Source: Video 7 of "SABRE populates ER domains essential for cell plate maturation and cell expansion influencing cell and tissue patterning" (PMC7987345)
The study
The authors delete or fluorescently tag the single SABRE gene of the moss Physcomitrium patens and use live imaging to ask where the protein is and what it does in cell growth and division.

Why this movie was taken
It compares, in pairs, three labels in dividing cells of protonemata (the filamentous juvenile tissue). There are three rows, one cell each: SAB/MT, SAB/ER and MT/ER. In each row the first-named label is on the left (grey), the second in the middle (grey), and the merge on the right (first green, second magenta). SAB is SABRE tagged with three mNeonGreens and overexpressed from the maize ubiquitin promoter. MT is tubulin (mCherry in the top row, GFP in the bottom row, a wild-type cell). ER is a luminal endoplasmic reticulum marker, mCherry-KDEL. The SAB signal is weak; the large round bodies in that channel are chloroplasts, which autofluoresce. Single medial confocal planes, one per minute; printed clock from 0 to 50 minutes. Scale bar 3 µm.

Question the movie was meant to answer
Where are SABRE, the ER and microtubules during cell division, and how do their locations and timing compare?

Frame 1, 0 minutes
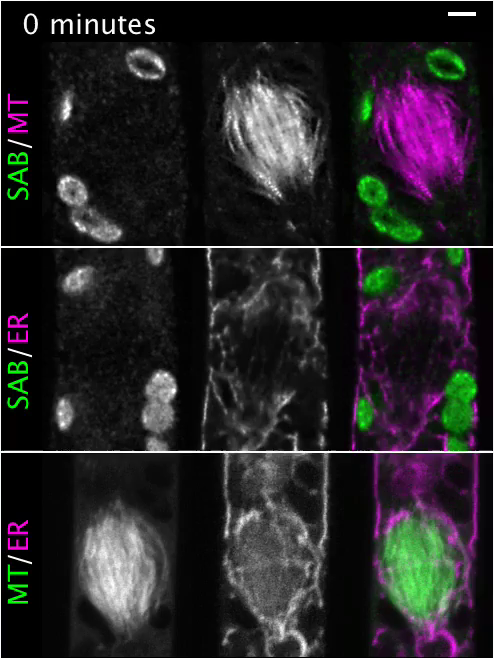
Three moss protonemal cells are dividing, and at least the bottom one has probably already pulled its chromosomes apart. Plant cells lack centrosomes, so microtubules organize themselves into a broad, barrel-shaped spindle, seen in the top and bottom cells as dense fibres along the cell's long axis. After the chromosomes separate, a plant cell normally assembles a phragmoplast, a microtubule array that guides vesicles to the midplane, where they fuse into a cell plate that grows outward to the side walls.

The ER mostly surrounds the array. In the bottom cell it forms an envelope, with weak diffuse signal inside, but a thin ER strand already crosses the midzone and a round, ER-rimmed body sits at one pole. In maize, ER gathers at the outer spindle regions through anaphase and at the cell plate only in telophase (PMC10360171). The strand therefore suggests late anaphase or telophase, and the rimmed body could be a reforming daughter nucleus. In the middle cell, ER gathers at both ends of an ER-poor region that is probably the spindle, though microtubules are unlabelled there.

SABRE shows only faint, scattered signal with no enrichment on the array or at the midplane; the bright bodies are chloroplasts.

Chromosomes are unlabelled, so stages are inferred. The test is whether SABRE reaches the division plane, and whether it arrives with the microtubules, the ER or both. Each row is a different cell, so timing between rows can be compared only approximately.

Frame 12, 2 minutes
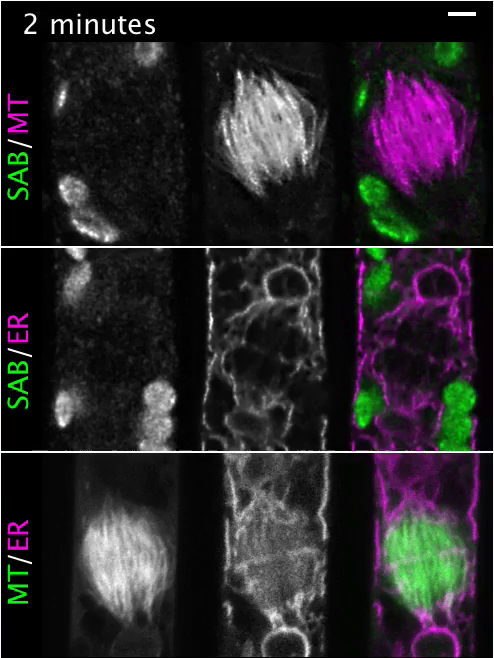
The cells are leaving mitosis, and their daughter nuclei are probably reforming while the microtubule array between them starts to become a phragmoplast. In the middle cell, a small oval compartment with a bright ER rim appears beyond one end of the ER-poor zone at 1 minute, about 4 µm wide, with a fainter one beyond the opposite end; both have enlarged by 2 minutes. A pair arising together at the two ends fits nuclei resealing their ER-derived envelopes, as small ER rings do at this stage in the study's ER-labelled control cell. A vacuole would not be expected to come in matched pairs. In the bottom cell, the ER-rimmed body at the pole contains more tubulin than the dark, empty spaces around it, which also argues against a vacuole.

The microtubule arrays change with them. In both labelled cells their tapered ends become blunter, the fibre bundles run more nearly parallel, and the array shortens from about 10 to 9 µm. Bundling and turnover at the outer ends probably drive this, because no centrosome holds the ends together.

ER also reaches the midplane: the bottom cell's strand persists, and by 2 minutes the middle cell shows a faint, broken ER line across its ER-poor zone. SABRE remains scattered, with no enrichment on the array or at the midplane.

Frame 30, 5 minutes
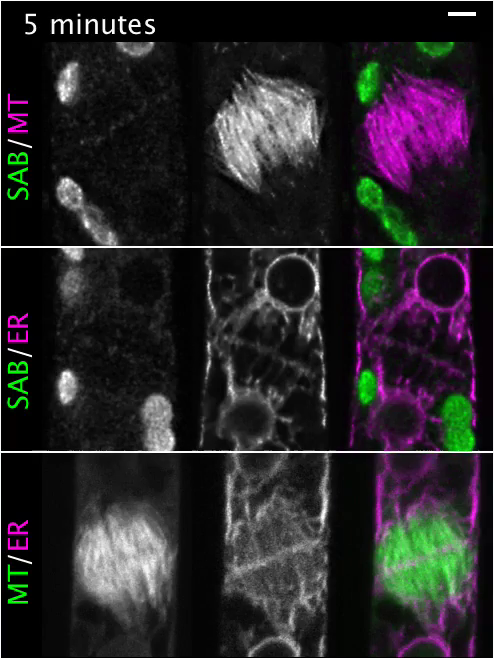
The array between the daughter nuclei is now becoming a phragmoplast, and the division plane gains both ER and SABRE. The array shortens to about 8–9 µm in the two labelled cells and broadens toward the side walls, reaching about 11 µm, probably because microtubules turn over at its outer ends while bundles are added at its edge. Its midzone is not yet a clear gap.

ER gathers where the cell plate should form. In the bottom cell the thin strand becomes a nearly continuous sheet across the array; in the middle cell the faint ER line becomes a definite tilted one, with short strands running from it toward the poles, perhaps along phragmoplast microtubules. Beyond both ends of this zone the reforming nuclei enlarge and round up, the clearer one reaching about 5–6 µm, and the interior of one still carries diffuse ER signal.

From 4 minutes SABRE forms a very faint, broken line across the midzone of the top cell and along the tilted ER line of the middle cell. It is above background in both, though barely visible by eye. In the middle cell the ER was detectable about 2 minutes earlier, but SABRE is so much weaker that this lead may only reflect detection.

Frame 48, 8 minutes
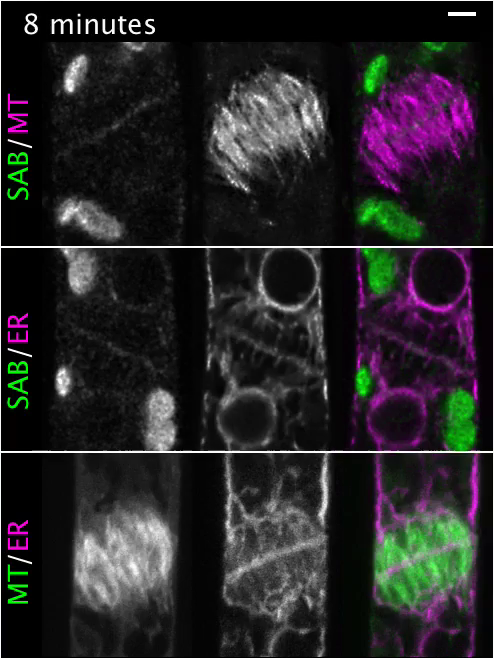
SABRE and ER build up together at the division plane as the phragmoplast matures. In the top cell, SABRE's broken line strengthens into a nearly continuous one across the midzone. In the middle cell, SABRE's line becomes clear by 6 minutes along the same tilted path as the ER. Its contrast roughly doubles from 4 to 8 minutes while the ER line gains about a third, so SABRE is catching up rather than waiting for a finished ER sheet. The matching lines place SABRE at the ER-rich plane, but do not show whether it sits on ER, plate vesicles or both.

The phragmoplasts stop shortening, at about 8 µm in the top cell and 9 µm in the bottom one, and sort into coarser, separated bundles. Their interiors begin to thin, and a shallow dip in tubulin opens at the midplane in the top cell, by about a fifth at 8 minutes. In other plants the two microtubule sets meet plus ends inward around the forming plate, so the dip is probably where the plate excludes them. SABRE follows this plane, not the bundles' length.

In the bottom cell the ER sheet reaches nearly from wall to wall, with more ER along the phragmoplast's outer faces. In the middle cell the daughter nuclei are now round, and short ER strands lie between them and the plane.

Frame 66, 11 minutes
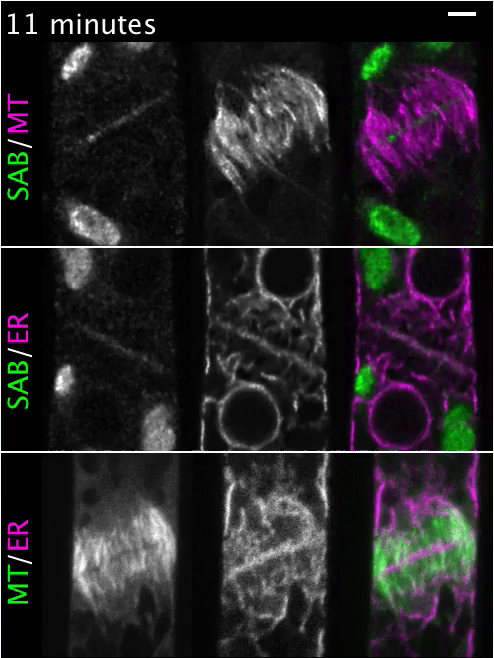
The phragmoplasts lose interior microtubules while the division plane gains SABRE and ER. By 11 minutes the top cell's central bundles are sparse and curved and the densest ones lie near the side walls; the bottom cell's array also dims centrally and stays bright at its flanks. Interior tubulin falls by about a quarter in each over these three minutes, and the dip along the midplane deepens to about a third. In other plant cells, microtubules depolymerize behind the maturing plate and persist at its growing edge, so this is probably the first step from a disc- to a ring-shaped phragmoplast.

SABRE's line becomes sharper and more continuous in the top cell, with a brighter spot near one end at 11 minutes, and strengthens along the ER line in the middle cell. Its accumulation as interior microtubules thin argues that it is not simply coating them.

ER strands flank the middle cell's plane like ladder rungs until 10 minutes, then become a more tangled network, perhaps because the microtubules guiding them are disassembling. Beyond them both daughter nuclei are smooth ER-rimmed spheres over 6 µm across, and the one with diffuse ER inside has cleared. In the bottom cell, an ER loop curves beside the phragmoplast, too close to the plane to be a nucleus of this kind.

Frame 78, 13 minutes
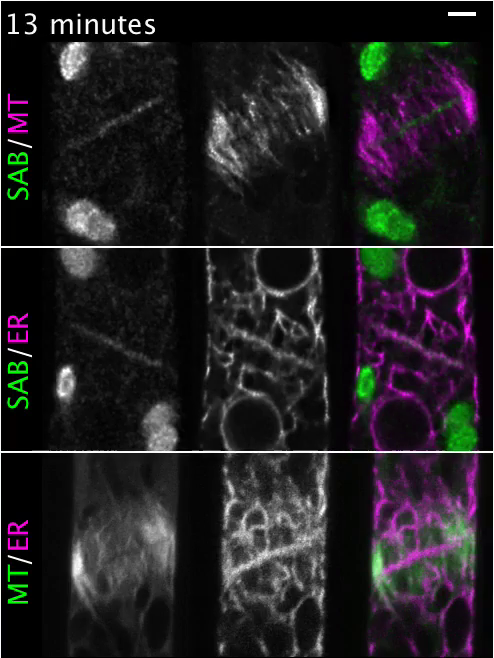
The phragmoplasts in the top and bottom cells are becoming rings, with microtubules cleared from the interior and kept at the expanding edge. Interior tubulin nearly halves in both cells between 11 and 13 minutes: the top cell keeps only sparse, thin central fibres between dense clusters at the side walls, and the bottom cell's interior dims similarly. In this medial plane, the paired clusters are probably a ring cut in cross-section, where vesicle delivery to the plate edge would continue.

SABRE and ER stay across the cleared interior, and both keep strengthening in the middle cell, so neither needs a dense microtubule array to remain there. SABRE's line in the top cell spans most of the gap and its brighter spot is gone by 12 minutes; in the middle cell it still follows the ER line.

ER beside the plate opens into coarser, polygon-like meshes, probably as tubules reconnect without microtubule guides, and the bottom cell's single loop gives way to several smaller ones. In the middle cell, the daughter nuclei begin to move away from the plane just as the phragmoplast interiors of the other cells clear, perhaps because fewer microtubules now lie between nucleus and plate.

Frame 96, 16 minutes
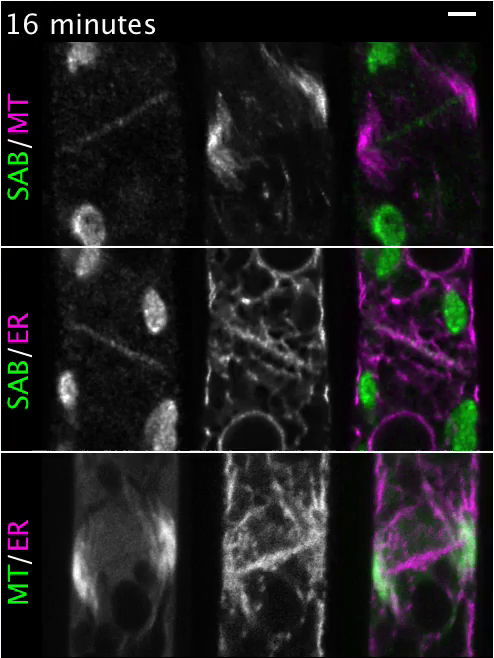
The phragmoplast finishes its change from disc to ring, leaving the division plane's ER and SABRE behind in a nearly microtubule-free interior. Short fibres still cross the top cell's centre at 14 minutes and are mostly gone by 15, the last remnant of an interior that had already lost most of its tubulin. The remaining microtubules flank the plane beside the side walls in the top and bottom cells, where they probably deliver vesicles to the plate's last growing edges. A few thin microtubules appear away from the plate in the top cell, perhaps an early interphase array using freed tubulin.

SABRE still spans most of the top cell's plane and follows the ER line in the middle cell, with no ring-like enrichment at the microtubule clusters. It therefore stays with the plane rather than tracking the phragmoplast outward.

The middle cell's daughter nuclei draw apart, each near edge retreating about 2 µm from the plate. Between them the large ER meshes break up by 15 minutes, and by 16 strands lie nearly parallel to the plate. In the bottom cell, a round space lacking tubulin and ER, probably a vacuole, now lies close to the plate.

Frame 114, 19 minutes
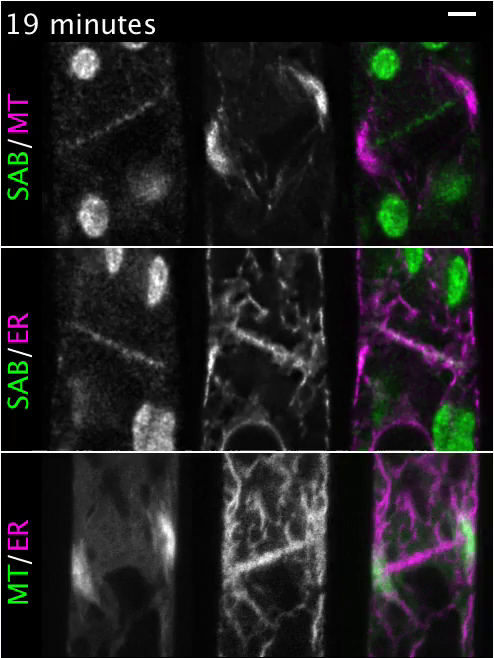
The ring phragmoplast is contracting to its last working edge while the interior of the division plane gathers still more ER and SABRE. In the top and bottom cells, the paired microtubule clusters lose their outer frays and shrink into compact wedges against the side walls, as expected if turnover leaves microtubules mainly where the plate is still joining the parental wall.

In the middle cell, the ER strands lying parallel to the plate are mostly gone by 17 minutes, and by 18 an ER-poor space, probably a vacuole, opens between the plate and one departing nucleus, leaving a single sharp ER line. SABRE overlaps it, and both gain about a third in strength over these three minutes. SABRE therefore stays with this plane ER or the plate itself rather than with the surrounding network. The other nucleus moves almost out of view.

The bottom cell's finer ER also resolves into separate tubules, while its probable vacuole becomes irregular and presses against the plate.

In the top cell, thin microtubules beyond the plate gather into a V by 18–19 minutes around a space nearly empty of tubulin, probably a vacuole, since the middle cell's nuclei lie well away from their plate by now.

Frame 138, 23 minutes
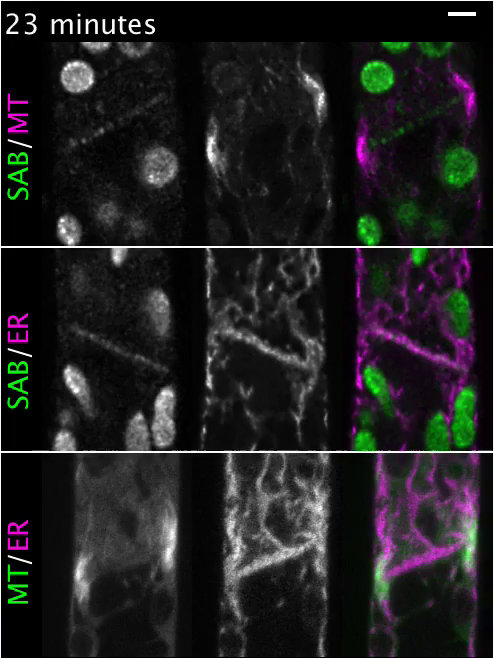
The phragmoplast is winding down at the side walls while SABRE and ER remain at the division plane, so neither depends on the dense microtubule array for retention. The top cell's microtubule wedges become thinner and dimmer, most clearly after 21 minutes, and the bottom cell's also flatten against the walls. Microtubules are probably disassembling as the plate completes its last attachments, although plate fusion itself is unlabelled.

In the middle cell, SABRE and ER at the plane reach their strongest so far at about 19–21 minutes and both weaken slightly by 23. Their shared timing suggests that they accumulate together while the plate is being built. A brighter SABRE spot near one end at 21 minutes soon fades. The top cell's SABRE line is strong at 22 minutes and fainter and more dotted at 23, but a signal this weak also breaks up through noise.

The middle cell's second daughter nucleus leaves the field by about 22 minutes. Chloroplasts move closer to the plate in the top and middle cells, and ER beside the bottom cell's plate opens into larger meshes, suggesting that interphase organization is returning. The top cell's V of microtubules opens into separate strands by 21 minutes, so it was transient.

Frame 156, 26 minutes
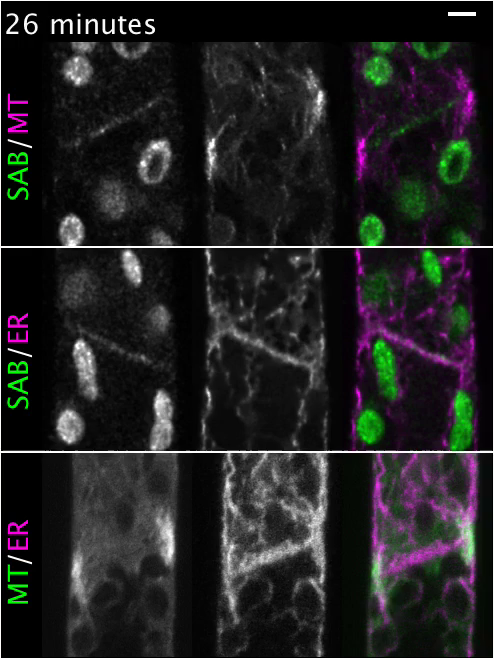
The division plane is outlasting its phragmoplast, and a new interphase cytoplasm is probably forming around it. In the top cell the microtubule wedges are compact at 24 minutes, then loosen at 25, and by 26 thin microtubules fan from them into the cytoplasm on both sides of the plate. New microtubules may be growing from these remnants, or forming nearby from freed tubulin. The bottom cell's wedges also shrink, but stay bright.

SABRE stays along most of the top cell's plane at about the same strength, and its dotted look varies from minute to minute without lasting spots. In the middle cell SABRE dims somewhat while still overlapping a sharp ER line. Because the ER there changes less, SABRE may be starting to leave first, although bleaching could contribute.

In the bottom cell, several rounded bodies rimmed with ER move up to the plate, mostly between 24 and 26 minutes, where a large dark space had been. Their size suggests chloroplasts, which are not separately visible in this row, carried in as cytoplasm displaces a probable vacuole.

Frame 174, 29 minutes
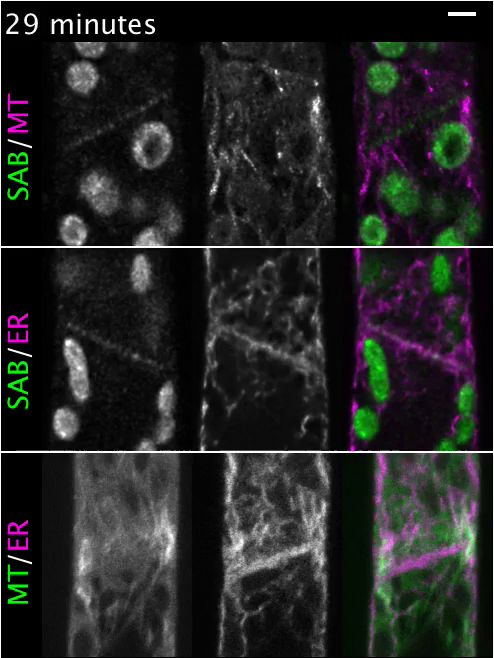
The last phragmoplast remnants are giving way to interphase microtubules, and the bottom cell now follows the top one. Its wedges stay compact to 28 minutes, then loosen at 29 as long fibres spread from near the plate's edge into both daughters. ER beside one wedge changes at the same time from a dense patch into several near-parallel strands, running the same way as the fanning microtubules. The ER is probably being drawn out along them, though this rests on one frame. In the top cell the wedges fragment, and by 28 minutes short, scattered microtubules cross the cytoplasm on both sides of the plate.

SABRE persists as a thin, weaker line, reaching nearly wall to wall in the top and middle cells. In the middle cell the plane ER becomes thinner and uneven over the same minutes, and SABRE, also weaker, still overlaps it, so both are declining once the plate no longer has a phragmoplast beside it.

The bottom cell's rounded bodies mostly leave the plate by 29 minutes, replaced by fine ER tubules, so they were passing through, as cytoplasmic movement would explain.

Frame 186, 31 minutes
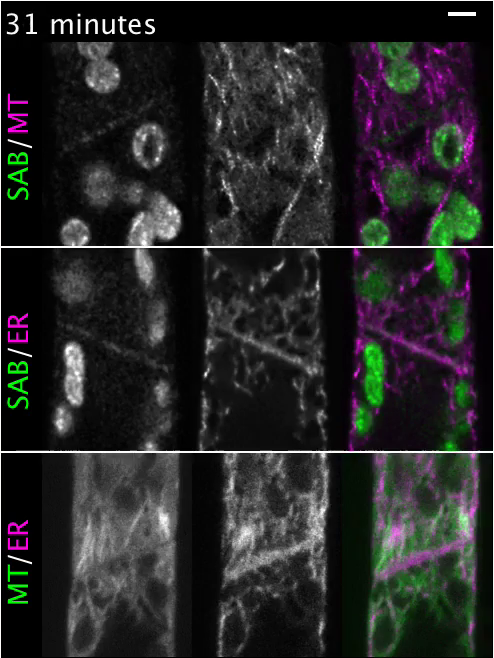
The daughter cells are extending their interphase microtubules while the division plane keeps its ER and a little SABRE. In the top cell, scattered bright dots and short pieces at 30 minutes give way by 31 to longer fibres lying mostly along the cell axis, including one long bundle beside the wall. The short pieces probably elongate or bundle, though fibres could also move into this plane. In the bottom cell, one wedge opens by 31 minutes into a fan of fibres in one daughter, with a dense ER patch overlapping it, while the opposite wedge is still a small compact remnant. The parallel ER strands beside that wedge do not persist, so the ER–microtubule association is local and short-lived.

In the middle cell, the plane's ER sharpens again and SABRE still follows it. The top cell's SABRE is weaker than at 29 minutes but still detectable along most of the plane.

Beyond the bottom cell's plate, thin tubulin-labelled strands border rounded dark spaces, probably cytoplasm around vacuoles, so not every strand is necessarily a microtubule.

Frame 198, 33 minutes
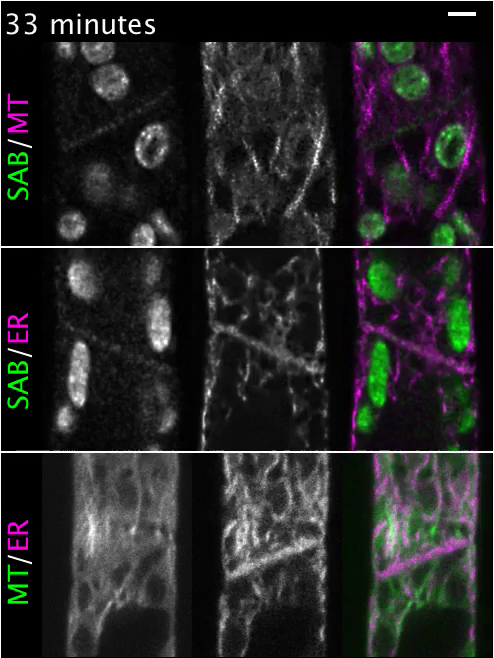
The daughters keep building interphase cytoplasm while the plane's ER and a weak line of SABRE outlast the phragmoplast together. In the middle cell, SABRE weakens slightly over these two minutes, as the ER line does, but it can still be followed along nearly the whole of that line from wall to wall. The top cell's SABRE also continues across most of the plane at about the same strength. Neither cell therefore shows SABRE leaving the plane while ER stays; both signals have simply become weaker, through real loss, bleaching or both.

The bottom cell's last compact wedge is gone by 32 minutes, leaving an axial bundle near the opposite wall of the same daughter. ER strands lie alongside it, but the plane's ER has no matching tubulin enrichment. In the other daughter, a large space lacking tubulin and ER, probably a vacuole, becomes sharply bounded by 33 minutes, with thin cytoplasmic strands between it and the plate.

The top cell's scattered fibres give way to fewer, longer ones, which could reflect bundling or movement through the focal plane.

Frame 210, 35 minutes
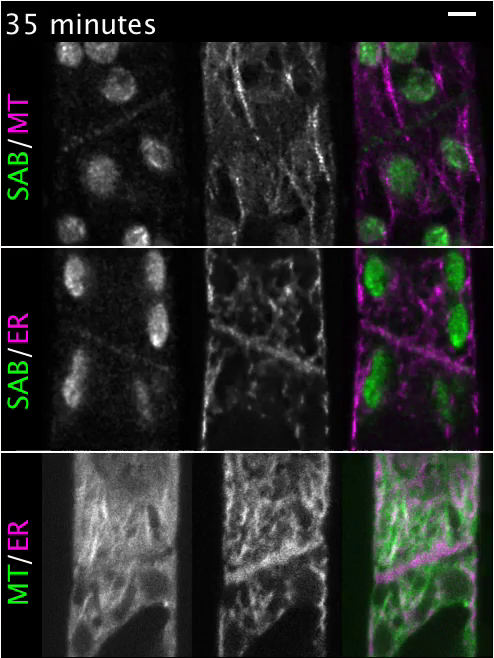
The daughters' interphase microtubules are turning over or moving quickly while SABRE and ER stay at the plane. In the top cell, the long bundle beside the wall is gone by 34 minutes, when shorter fibres bend around chloroplasts; by 35 a new long bundle in the other daughter ends near the plate. Individual bundles therefore last only a minute or two in this plane, through disassembly, sliding or drift out of focus.

SABRE still follows the middle cell's ER, a little weaker and patchier at 35 minutes than at 34. The top cell's line also persists.

In the bottom cell, the axial bundle loosens into several fibres, and cytoplasm rich in tubulin and ER fills in between the plate and the probable vacuole, whose edge now slopes away. In the other daughter, a broad zone with even, intermediate tubulin signal comes into view by 35 minutes. It is not as dark as the vacuole, but it lacks the bright ER rim that outlines nuclei, so it could be a nucleus, a vacuole or chloroplasts lying out of focus. Beside the plate, a smaller grey disc about 4 µm across, with no bright ER rim, is probably a chloroplast.

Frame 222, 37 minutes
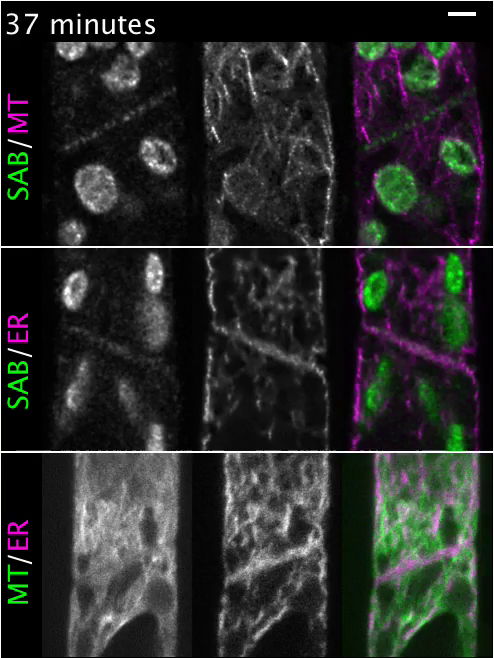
The daughters' interphase microtubules keep rearranging while SABRE and ER persist across the plane, now long after the phragmoplast has gone. In the top cell, the long bundle ending near the plate shortens by 36 minutes and is lost from this plane by 37. Thin fibres then criss-cross the other daughter and run along its side wall, consistent with a developing cortical array.

SABRE's line is still faint at 36 minutes but brighter and beaded from nearly wall to wall at 37. Chloroplasts sharpen at the same time, so better focus may explain much of this gain. It does show that the earlier dimming was not steady loss. In the middle cell, SABRE still overlaps the plane's ER, which meets cortical ER at the side walls while the cytoplasmic ER mesh breaks into patches.

In the bottom cell, axial fibres become shorter and less distinct. The probable vacuole's edge rounds into a dome bordered by tubulin and ER, and dark rounded bodies, probably chloroplasts, again lie beside the plate.

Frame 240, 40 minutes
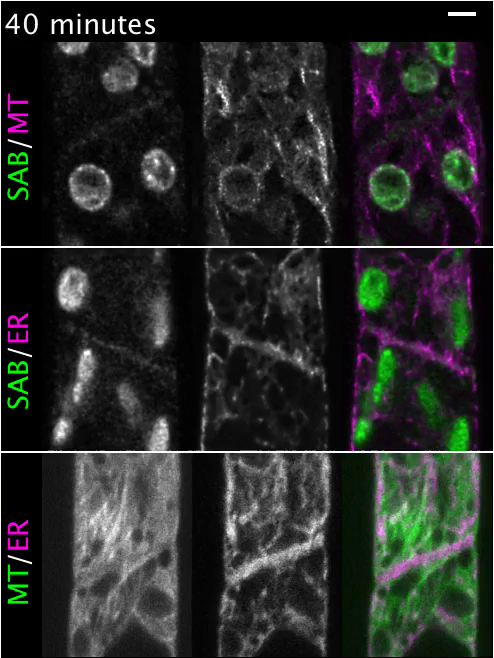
The daughters' interphase microtubules are bundling again while SABRE and ER hold at the plane. In the bottom cell, the axial fibres that had become indistinct at 37 minutes return as thick bundles in one daughter by 39, and long fibres run from near the plate along the probable vacuole in the other, so their earlier loss was temporary. The plane's ER is a sharp band from wall to wall without matching tubulin enrichment. In the top cell, criss-crossed fibres near one side wall give way at 40 to a bright bundle, through bundling or movement into this plane.

SABRE in the top cell weakens each minute to 40, when it is about half as strong as at 37 and patchier, though still above background along about three quarters of the plane. In the middle cell SABRE instead strengthens at 40, and the plane's ER strengthens in the same minute. The shared jump points to focus as well as to the amount of protein, so single-minute changes in either cell should not be read as arrival or loss.

The middle cell's cytoplasmic ER opens into rounded meshes beside a denser patch, and short ER branches project from the plane, probably linking it to the surrounding network.

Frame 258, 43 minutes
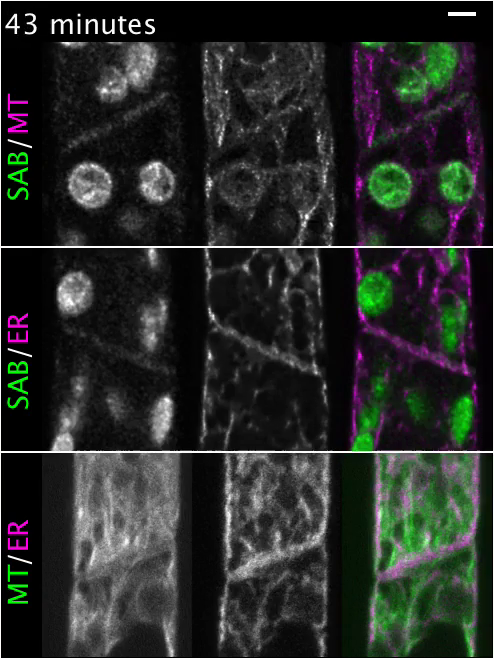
SABRE stays at the mature plane while the cytoplasm beside it keeps reorganizing. In the top cell, the SABRE line that was weak at 40 minutes is clearer by 41 and nearly continuous from wall to wall by 43, so the protein had not left. Recruitment or a small focus change could explain the gain. Tubulin shows no line at the plate until 43 minutes, when a faint one appears just to one side of SABRE, perhaps the first microtubules settling along the new wall. Dark, probably vacuolar spaces open beside the plate.

In the middle cell, the plane's ER loses its short side branches by 42 minutes and becomes a straight, sharp line, still overlapped by faint SABRE. The denser cytoplasmic ER patch meanwhile separates into strands and loops, one of them around a chloroplast by 43. The plane ER is therefore steadier than the network linked to it.

Interphase microtubules remain short-lived: in the top cell, parallel bundles near one side wall are prominent at 42 minutes and mostly gone at 43, while the bottom cell's thick axial bundles thin out, leaving short fibres near the plate.

